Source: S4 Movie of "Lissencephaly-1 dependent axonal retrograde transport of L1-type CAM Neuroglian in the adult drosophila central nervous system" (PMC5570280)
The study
The authors use the Giant Fiber (GF) neurons of adult Drosophila to film axonal trafficking of the cell adhesion molecule Neuroglian (Nrg), and test the role of Lis1, a regulator of the motor protein dynein.

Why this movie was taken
It is the Lis1 knockdown condition, paired with a wild-type background movie (S3). GF-Split-Gal4 drives Nrg tagged with eGFP at its C-terminus, plus Lis1 RNAi, in the GF only, switching on late in pupal development after the synaptic terminals have formed. The dissected adult nervous system was imaged live by confocal microscopy; one GF axon is shown in the cervical connective, with the soma towards the left. The single grey channel is Nrg-eGFP, on vesicles and the axonal membrane. A small region was photobleached for 30 s to make vesicles easier to see; whether the file includes pre-bleach frames is not stated. The caption gives one image every 2 s for 10 min (the main text says one per second). Scale bar 10 µm. No clock is printed.

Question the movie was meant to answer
How do Nrg-eGFP vesicles behave in the axon, including in the bleached region, when Lis1 is knocked down in the mature neuron?

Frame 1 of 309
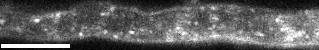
The Giant Fiber is a large descending neuron of the fly's escape circuit. Its axon runs from the brain through the cervical connective to thoracic terminals, where it drives the jump motor neuron and the interneuron serving the flight muscles. Neuroglian, the fly L1-type adhesion protein, is made in the soma and must be carried along this axon. In axons generally, microtubule plus ends point away from the soma, so kinesins carry vesicles toward the terminals and dynein carries endosomes and other cargo back. Lis1 helps dynein engage cargo and microtubules, so its loss might reduce retrograde runs, and anterograde ones too if the two motors depend on each other. Because knockdown starts after the terminals form, the movie tests transport maintenance rather than axon growth.

Here the axon is continuous and roughly 4–5 µm wide, with Nrg-eGFP tracing its membrane and filling many puncta, probably vesicles, some of them clustered. Cargo is therefore present in the shaft despite the RNAi, though one frame cannot show whether it moves. Nrg-eGFP is dimmer on the soma side and denser distally, which could reflect bleaching, focal depth or real accumulation; no sharply bounded bleached zone is evident yet.

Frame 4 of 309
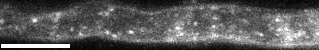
Most of the bright Nrg-eGFP vesicles stay essentially parked over these few seconds. The punctum near mid-shaft, those in the patch just distal to it and the one at the edge of the dense distal patch keep their places to within about 0.1 µm. In other axons, a vesicle on a steady kinesin or dynein run covers roughly 0.5–1 µm per second, so it would have moved several micrometres here, and no bright punctum does.

Two creep in opposite directions. The bright one nearest the soma shifts about 0.3 µm toward it, and one along the axon's edge moves a similar distance distally, so uniform sample drift cannot explain both. Weak or opposed motor pulling, or jostling of tethered cargo, probably could. Resting cargo is also common in normal axons, so so short a window cannot pin this on Lis1 loss, and faint, fast vesicles could be missed between frames.

The Nrg-eGFP level shows no abrupt drop or recovery that would mark bleaching.

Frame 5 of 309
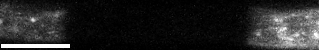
The bleach has now been applied: Nrg-eGFP fluorescence is gone from about 26 µm of mid-axon, both on the membrane and in the vesicles. The vesicles and Neuroglian there are probably still in place, just dark. The first four frames were therefore pre-bleach, so this bleach cannot explain the dimmer soma side suggested in my first note.

The dark segment works as a directional test. A bright vesicle entering from the soma side would be anterograde cargo, and one entering from the distal side would be retrograde cargo, the run expected to need dynein and Lis1. None is visible inside yet. The fairly sharp borders, especially toward the soma, hint that membrane Neuroglian diffuses slowly, perhaps held by the ankyrin–spectrin skeleton.

In the flanks, the bright vesicle nearest the soma is still there, only about 0.2 µm closer to it. If the 30 s bleach falls between these frames, that vesicle probably remained nearly stationary.

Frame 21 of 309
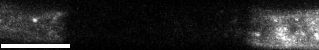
Retrograde Neuroglian traffic becomes visible: from about 16 s after the bleach at the captioned rate, three dim Nrg-eGFP vesicles enter the bleached segment from the distal side, each in its own lane. The first, near the axon's edge, covers about 2.6 µm toward the soma in 16 s (0.16 µm/s). The other two follow a few seconds later, and by the end all three lie about 2–4 µm inside the border. Steady progress along separate lanes fits dynein-driven carriers better than membrane diffusion, so some retrograde movement probably survives Lis1 knockdown.

The bright vesicles do not join in. The one on the soma side drifts about 0.3 µm distally, undoing its earlier creep toward the soma, which favours a tethered or weakly pulled vesicle over a directed run. The one just outside the distal border holds its place, while the dense patch beyond it changes in detail but stays put.

No vesicle enters from the soma side, though dimmer Neuroglian there would make entry harder to see. Both membrane borders stay where they were, so membrane Neuroglian diffuses slowly.

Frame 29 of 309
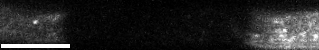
The dim retrograde Nrg-eGFP vesicles keep running while the bright ones stay parked. At the captioned rate, one covers about 6.4 µm toward the soma in 16 s (0.4 µm/s), ending roughly 9 µm inside the distal border. A second, nearer one edge of the axon, covers about 3.5 µm (0.2 µm/s). The vesicle along the other edge advances some 1.7 µm and then fades. Different lanes and speeds make these independent carriers, not diffusion or a sliding cytoskeleton. Dynein can therefore probably still move some cargo in this axon, through residual Lis1 or without much of it. In wild-type Giant Fibers, Neuroglian is known to travel in fast vesicles and in slower retrograde ones that often change speed (PMC6640005), so the pace alone does not show a defect.

The large vesicles on the soma side and at the distal border hold their positions along the axon; a slight sideways shift is probably tissue drift. Within the dense distal patch, puncta separate and merge locally, but none makes a sustained run. No vesicle enters from the soma side, and the membrane Neuroglian borders barely change.

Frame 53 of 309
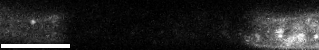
A brighter Nrg-eGFP vesicle now enters the bleached segment from the distal side, runs slowly and stops. It crosses the border about 12 s into this interval at the captioned rate, covers about 3 µm toward the soma in 22 s (0.14 µm/s), and then parks roughly 4 µm inside. Another punctum just behind it lingers 1–2 µm inside the border. At least one fainter vesicle, probably from the earlier group, goes on to about 12 µm inside, though its identity can be lost between views. Faint cargo therefore travels far while brighter cargo stalls early, which would fit larger vesicles meeting more drag, tethering or opposing kinesin when dynein pulls weakly. Vesicles also pause in normal axons.

The soma-side vesicle creeps about 0.5 µm toward the soma, then slips back about 0.2 µm, while the distal border vesicle holds still, so this is local movement rather than drift. In the dense patch, bright puncta settle side by side and stay parked. No anterograde entry is visible, and the membrane Neuroglian scarcely recovers.

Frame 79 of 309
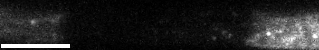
Retrograde Nrg-eGFP transport now reaches the soma-side half of the bleached segment, carried by faint vesicles. At the captioned rate, one covers about 6.5 µm in 28 s (0.23 µm/s) and ends some 5 µm short of the soma-side border; another covers about 4 µm at 0.16 µm/s and crosses the middle. Lis1 knockdown has therefore not abolished long retrograde runs.

Brighter cargo moves less. A vesicle that lingered 1–2 µm inside the distal border sets off, covers about 3 µm in 22 s (0.13 µm/s), passes the vesicle parked near 4 µm in a neighbouring lane, and leads the bright group at about 5 µm inside. A parked vesicle beside a moving one suggests local tethering or separate motor states rather than a moving track.

In the dense patch, one of the paired vesicles creeps about 1.6 µm toward the soma and stalls, while its partner stays put. Stationary neighbours argue against tissue drift or bulk flow. The soma-side vesicle jiggles without net progress, and no anterograde entry is visible. The membrane Neuroglian barely recovers.

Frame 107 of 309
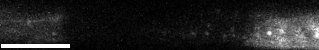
Retrograde Nrg-eGFP cargo completes the crossing of the bleached segment: a faint vesicle covers its last 4 µm in 22 s at the captioned rate (about 0.19 µm/s) and reaches the soma-side border. Another faint one covers about 6 µm at a similar pace through the middle. Some dynein-driven runs are thus long despite Lis1 knockdown.

The brighter vesicles remain slow. Their leader travels about 2.4 µm toward the soma over some 28 s (0.09 µm/s), then only another 0.6 µm in the next 28 s, ending about 8 µm inside the distal border. Behind it, a cluster 3–4 µm inside splits in two: one part follows the leader for about 2.5 µm and slows, while the other creeps about 1 µm distally and parks. Opposite movement from one place suggests kinesin and dynein compete on this cargo, or that tethers let go unevenly, and it argues against a moving track.

The bright vesicle just outside the border stays parked. The soma-side vesicle jiggles, then dims and shifts about 0.5 µm toward the soma. No anterograde entry from the soma side is convincing, and the membrane borders barely change.

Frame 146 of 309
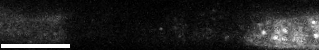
The leading bright Nrg-eGFP vesicle resumes its retrograde run, so its slowing was a pause. It stays nearly still until a follower comes up close behind, then covers about 4.2 µm toward the soma in some 30 s at the captioned rate (0.14 µm/s). It stalls for the last 30 s about 12–13 µm inside the distal border, while the follower parks where the leader had been. Fainter vesicles keep crossing ahead of them: one covers about 3.3 µm in 12 s (0.28 µm/s), and another is running through the soma-side half as the interval ends.

In the dense patch, a newly arrived bright vesicle or close pair probably travels 5–6 µm toward the soma in about 40 s. The border vesicle shifts about 1 µm the same way, then parks. These different start and stop times make drift or bulk cytoskeletal movement unlikely and favour individual motor pulling, probably by dynein with residual Lis1.

The soma-side vesicle runs about 4 µm toward the soma (0.09 µm/s) and leaves the field. No anterograde entry is visible, and the membrane Neuroglian borders hardly recover.

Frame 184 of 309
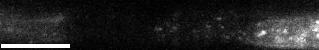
Nrg-eGFP vesicles still enter only from the distal side, each moving and pausing on its own schedule. The leader stays parked 12–13 µm inside that border for the whole interval (roughly 76 s at the captioned rate), so its total stall now exceeds 100 s. Two later vesicles run up behind it. One covers about 4 µm in 24 s (0.16 µm/s), pauses for some 16 s, then covers another 2.7 µm in 12 s (0.23 µm/s). The other covers about 7.5 µm in 32 s (0.24 µm/s) along a different lane. Both stop about 2 µm short of the leader. Separate lanes and a shared stopping region suggest weak, intermittent dynein pulling plus a local obstacle or tether, though that cause is a guess.

Early in the interval, a faint vesicle travels through the soma-side half at about 0.17 µm/s and comes within 1 µm of the soma-side border. That half then stays empty.

In the dense patch, a vesicle creeps about 2 µm toward the soma over 38 s, reaches the parked border vesicle, and stalls against it. No anterograde entry is visible, and membrane Neuroglian still hardly recovers.

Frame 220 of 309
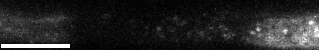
Retrograde Nrg-eGFP cargo keeps creeping through the bleached segment, and one vesicle now gets past the place where the leader stalled. At the captioned rate it draws level with the parked leader, goes by in the same lane, and reaches about 16 µm inside the distal border some 30 s later. The stalled punctum remains behind, so whatever holds it does not block the whole lane; a tether on that vesicle is one possibility.

A dim punctum also appears about 9 µm from the soma-side border and moves roughly 3 µm toward the soma over 60 s, with pauses; where it came from is unclear. A clearer vesicle along the axon's edge covers about 6 µm in 70 s, but unevenly: it creeps, waits about 20 s, then runs 4 µm in 12 s (0.3 µm/s) and parks. Such brief, quick runs suggest that dynein can pull well once engaged, and that cargo spends much of its time waiting.

The vesicle pair at the distal border separates, one moving about 1 µm toward the soma. No anterograde entry is visible, and the membrane Neuroglian still hardly recovers.

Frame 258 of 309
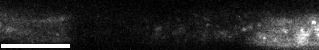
Nrg-eGFP vesicles now move in both directions over short distances while their neighbours stay anchored. At the captioned rate, the vesicle at the distal border creeps about 0.8 µm toward the soma in 12 s, slips back by a similar distance, and then creeps forward again. In the soma-side half, the dim punctum probably continues to about 3 µm from the soma-side border, turns back by some 1.7 µm, and parks there to the end. At the stall site, a punctum shifts about 0.5 µm distally, and in the last 10 s a vesicle leaves it distally, covering about 1.2 µm. Reversals like these suggest that kinesin is also engaged and that neither motor keeps control for long, although a recoiling tether could produce the smallest ones.

Meanwhile a vesicle 4–5 µm distal of the border holds within about 0.1 µm for all 76 s, and another near the axon's edge only jitters, so drift is not responsible.

No vesicle enters from the soma side, and the membrane Neuroglian border there stays sharp. The distal patch brightens locally, from either gathering vesicles or a focus change.

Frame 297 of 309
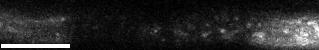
Anterograde Nrg-eGFP movement now becomes visible. A dim vesicle enters from the soma-side border and covers about 3 µm away from the soma in 12 s at the captioned rate (0.24 µm/s) before fading. The vesicle that left the stall site continues distally for almost 4 µm in 22 s (0.18 µm/s). Late in the interval, a third sets off about 4 µm inside the soma-side border and covers about 4 µm at a similar pace, and a fourth creeps distally toward the stall site. Kinesin therefore can still move some of this cargo with Lis1 reduced, though these vesicles are few and dim. Those starting inside the segment could be retrograde cargo that reversed.

Retrograde movement continues too. A bright vesicle starting about 1 µm inside the distal border covers roughly 3.5 µm toward the soma in 52 s, its pace rising from about 0.05 to 0.11 µm/s, and stops near 4 µm inside. The stall-site punctum shifts about 0.9 µm toward the soma, then holds. A vesicle 6–7 µm inside stays put for the last 52 s, and one 4–5 µm distal of the border holds throughout, so drift cannot explain either direction.

The soma-side membrane border remains sharp.

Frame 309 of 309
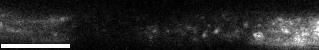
Nrg-eGFP vesicles move in both directions to the last frame, still in stop-start fashion. The bright vesicle near 4 µm inside the distal border restarts, covers about 0.9 µm toward the soma in 8 s at the captioned rate (0.11 µm/s), and pauses again. Meanwhile two dimmer vesicles move away from the soma. One covers about 3 µm in 16 s (0.2 µm/s) and stops just short of the stall site; the other reaches the stall site and joins the punctum there, which brightens. In the last 4 s a punctum moves off on its distal side. The vesicles 6–7 µm inside and 4–5 µm distal of the border only jitter.

Over the whole movie, most entering cargo comes from the distal side and moves toward the soma, and only one dim vesicle is seen entering from the soma side. The knockdown therefore leaves retrograde movement, probably through residual Lis1 or inefficient dynein, and a little anterograde movement late. Fast anterograde carriers could be missed at this frame spacing, and dim ones near the soma could escape detection. The 309 frames fit 2 s spacing over 10 min; even at 1 s, most of these runs would be slow. The soma-side membrane border stays sharp.

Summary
The Giant Fiber carries Neuroglian-bearing vesicles along its axonal microtubules. In other axons, kinesins move cargo toward the terminals, and dynein, helped by Lis1, moves it back toward the soma. Before bleaching (frames 1–4, 0–6 s at 2 s per frame), Nrg-eGFP marked the membrane and many puncta, and the bright ones were nearly stationary. From frame 5, about 26 µm of mid-axon was dark. From about 24 s, dim vesicles entered from the distal side in separate lanes and ran toward the soma at roughly 0.15–0.4 µm/s; faint ones reached the soma-side border by about 180 s and again by about 310 s. Brighter vesicles followed from about 70 s but moved in short steps with long pauses, and by about 260 s their leader had stalled 12–13 µm inside. After about 440 s some vesicles reversed, and from about 500 s a few ran distally, one of them entering from the soma side at about 520 s. Neighbouring vesicles stayed parked, so tissue drift cannot explain these movements. Intermittent dynein pulling, sometimes opposed by kinesin, probably can. Membrane Neuroglian hardly recovered.

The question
In this Lis1-knockdown axon, most bright Nrg-eGFP vesicles jostle or stay parked. Cargo enters the bleached region mainly from the distal flank and moves toward the soma with repeated stalls (frames 13–309). Retrograde transport is therefore not abolished, but it looks impaired beside the wild-type movie (S3). There, most vesicles cross the whole segment with brief pauses: over 20 s stretches about a quarter of tracked vesicles are parked, against about two thirds here, and the typical retrograde run is about 0.18 rather than 0.12 µm/s. Slow retrograde vesicles that change speed are normal in the Giant Fiber (PMC6640005), so the change is mainly in stalling. Anterograde transport cannot be judged well. A few slow distal runs appear late (frames 253–309), but wild-type vesicles filmed at four frames per second (S2, another driver line) move distally at nearly 2 µm/s, too fast to follow at 2 s spacing, and S3 shows almost none either. One axon per condition, unknown residual Lis1 and a single focal plane limit the conclusion.

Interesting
1. Vesicles stop repeatedly 12–13 µm inside the distal border, where a punctum persists from about 260 s to the end, yet at least one vesicle passes it and others later leave or join it distally. A tether, organelle or microtubule gap could hold cargo there. Confidence is moderate for the stalling, low for the cause. Co-imaging microtubules and mitochondria, and re-bleaching the same segment, would test it.

2. Membrane Neuroglian refills only about 10% over 10 min, and the wild-type movie shows much the same, so this slowness probably does not depend on Lis1. Anchoring to ankyrin–spectrin could restrain diffusion. Confidence is high for the slow recovery, low for anchoring. Compare recovery of Neuroglian lacking its ankyrin-binding site, with a freely diffusing membrane marker as control.

3. Neuroglian is nearly twice as dense distally as toward the soma before the bleach, whereas in the wild-type movie it is almost even. Distal retention of cargo or low supply from the soma could explain this, as could focus or axon tilt. Confidence is low. Z-stacks along whole axons with a co-expressed membrane reference, in knockdown and wild type, would test it; photoconvertible Neuroglian released at the soma would measure supply.

